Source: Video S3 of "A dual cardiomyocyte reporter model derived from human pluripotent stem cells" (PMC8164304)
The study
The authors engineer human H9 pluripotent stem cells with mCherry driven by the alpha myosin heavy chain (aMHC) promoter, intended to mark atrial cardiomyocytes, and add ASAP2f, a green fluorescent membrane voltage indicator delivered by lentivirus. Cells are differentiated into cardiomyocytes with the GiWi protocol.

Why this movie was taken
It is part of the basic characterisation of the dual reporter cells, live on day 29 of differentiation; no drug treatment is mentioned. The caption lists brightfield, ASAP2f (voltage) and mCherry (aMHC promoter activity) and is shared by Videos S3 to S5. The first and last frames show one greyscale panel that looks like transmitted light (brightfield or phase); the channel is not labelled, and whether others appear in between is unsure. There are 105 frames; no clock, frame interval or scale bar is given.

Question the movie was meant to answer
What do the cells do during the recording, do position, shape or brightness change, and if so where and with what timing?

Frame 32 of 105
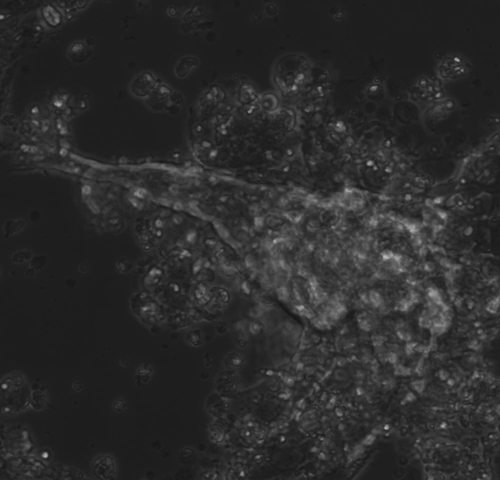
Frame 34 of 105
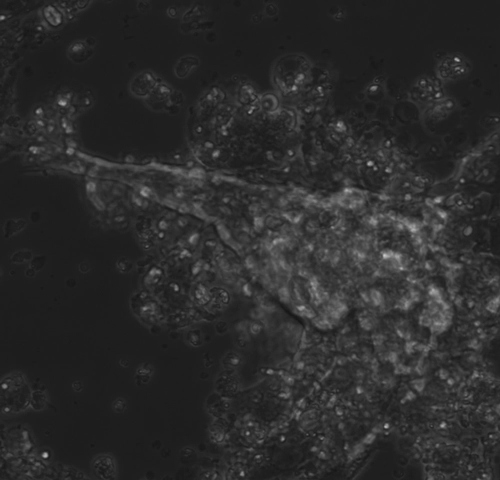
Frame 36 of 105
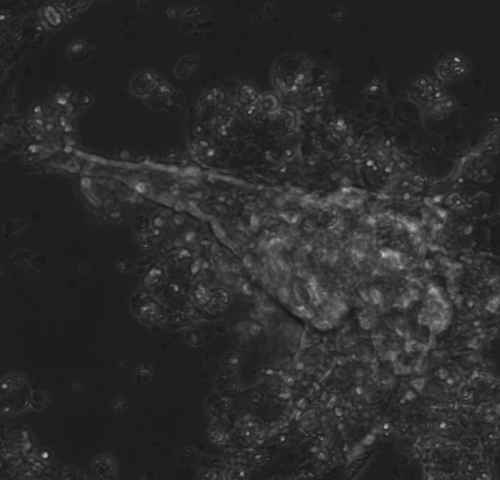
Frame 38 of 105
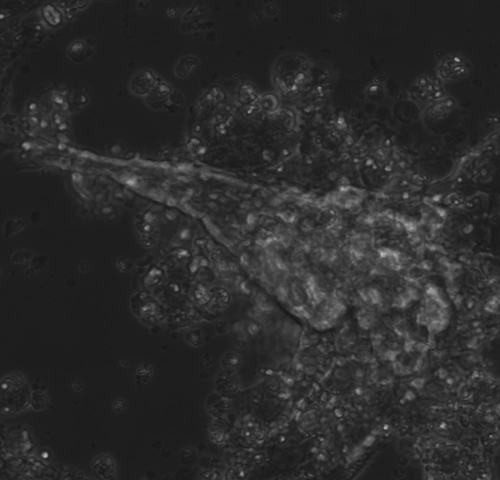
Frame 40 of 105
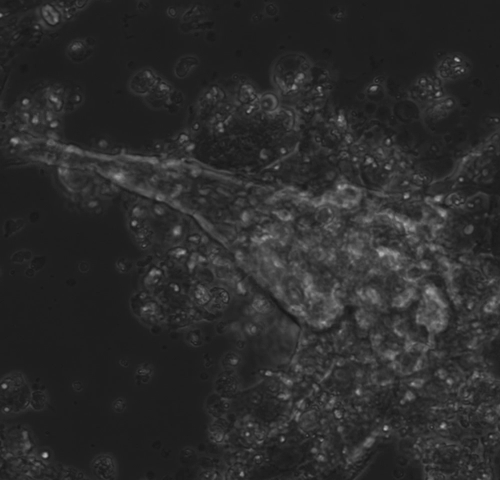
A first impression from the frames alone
Outer-wedge cells take a different path out than in, so each beat traces a loop. Seen: at nearly the same position along the wedge, the strand cell sits lower, away from the upper strand, during shortening (frames 87-88, 32) and clearly higher during re-lengthening (38, 95). The hanging body shows below the strand during shortening, merges with a bright strand segment at about 36-40 and 95-96, and reappears below by 42-43 and 99. Inference: the wedge's state depends on more than its length. The strand may roll about its axis, transverse cells may still pull after lengthwise force has fallen, or viscoelastic tissue may lag. The earlier notes mention narrowing and a lost bright edge, but not a closed loop with possible rolling. A repeatable loop would mean that a one-axis contraction trace from brightfield misses part of the mechanics.

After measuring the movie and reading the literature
Beating heart tissue returns along a different path
In all five beats measured in one lab-grown piece of human heart tissue, its outermost arm came back along a different path from the one by which it was pulled in; uneven timing of shortening along the arm is the likeliest cause but is not proven.

The cause is untested: nothing here measures force, depth, or the off-screen attachment. What is established is a movement, in one piece of tissue.

The movie shows a day-29 human cardiomyocyte culture in which a tapering arm is pulled towards a dense mass at each beat. Two beats are recorded.

The reader's loop is real. Half-way along its 31-pixel excursion, the strand cell lies 7.1 and 8.0 pixels higher on the way back than on the way in; the lobe cell further out, 8.4 and 8.9 pixels. Error for these cells is about 1 pixel. All five outer landmarks loop in the same direction in both beats; the two usable inner ones do not. Dense flow agrees. In the ASAP2f movie of the same field, two outer landmarks loop the same way in three of three beats, though backward tracking of one failed twice; landmarks nearer the mass loop little, and one weakly in the opposite direction. That makes five of five beats, one tissue.

The description needs correcting. Both edges of the arm loop together, and the material gap between strand cell and upper strand changes by only about 1 pixel between directions. The upper strand sags on pull-in, straightens on return, and the strand cell passes its rest line by 3.5-4.7 pixels, of which about 2.9 is transient.

I favour uneven timing along the arm. Inner upper-strand segments are shortest three to five frames after onset; an outer upper segment only at eight to eleven frames, and the outermost lower one at eight to nine. Against a simple inner-then-outer sequence, one outer lower segment is already short by frame two, some lobe distances are shortest then, and the small early stretch of the outer segment is near measurement error. Voltage-dye dimming starts in the same frame in all four boxes and recovers first, not last, in the arm, although movement contaminates that signal. Passive lag therefore remains a serious rival, and a small roll or tilt cannot be excluded: the gap across the wedge varies by about 3 pixels. The merging of the hanging body, seen by eye, does not decide between bending and rolling.

The paper plots only fluorescence from two inner spots and does not describe movement in the parts read. The nearest paper opened already reports that relaxation spreads from centre to edge and that motion directions vary in cardiomyocyte sheets. What remains new is the landmark-level loop of a bending arm. For this tissue, a one-axis brightfield trace would miss sideways motion; wider claims are not tested.

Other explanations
1. Passive viscoelastic lag or drag alone (about 30%). For: slow tail, leftmost node returns last, no late voltage seen in the arm. Against: sideways overshoot past rest and outer shortening below rest length; slow neighbours resisting return could still compress a segment. Not separable here.
2. Rolling or tilt as main cause (about 10%). For: hanging body merges, brightness changes; transverse gap from upper bud to lobe cell varies by 2.8 px (beat 1) and 3.4 px (beat 2). Against: both edges loop together; bud-to-lobe length stays 48.4-49.5 px in beat 1 (beat 2 output was cut off, so not claimed). Needs depth imaging, which is not available.
3. Focus change or tracking error (about 4%). Against: lobe cell remains a sharp ring; offsets exceed its error several-fold; two methods and two channels agree.
4. Stage or whole-frame movement (<1%): debris and inner tissue do not loop.
5. Transverse cells still pulling: at most minor, given the roughly 1 px strand-to-bud gap change.

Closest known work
Nearest, opened: PMC7511828. Human iPSC cardiomyocyte sheets: mechanical order does not match electrical order, relaxation spreads from centre to periphery, a region may be passively stretched, vector directions of contraction and relaxation depend on pacing site. Same: regional timing differences, late peripheral relaxation. What is left as new: a landmark-level closed loop with bending of an arm, in one tissue.
PMC13492994 (opened): strain-peak asynchrony in cardiac microbundles from brightfield; passages read give no in/out path per landmark.
PMC4312577 (opened): beating cardiac syncytia kinematics; no match for trajectory, loop or hysteresis.
PMC5387404 (abstract only): contraction trajectory of a marker on beating hearts in situ; may show similar loops, not checked.
PMC10965069, PMC3984432 (abstracts only): motion-analysis tools.

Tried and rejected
Dense flow on raw crops gave false 3-6 px drift of static debris; correlation tracking was used for numbers instead. Landmark far300 lost lock (10 px) and was dropped. Hanging-body track did not close and was not used. Idea that only the lower strand loops: rejected. Splicing or repeats: contraction takes 2-3 frames, relaxation about 10, and the beats are similar but not pixel-identical. Electrical delay of the arm: not found; the arm box recovered first, motion-contaminated. The S4 script stopped on static landmarks after the moving ones had printed, so S4 has no full static control (one static cell: 0.4 px in one beat). My first report said the gap across the wedge stays within 1 px; the transverse part varies by about 3 px, now corrected.

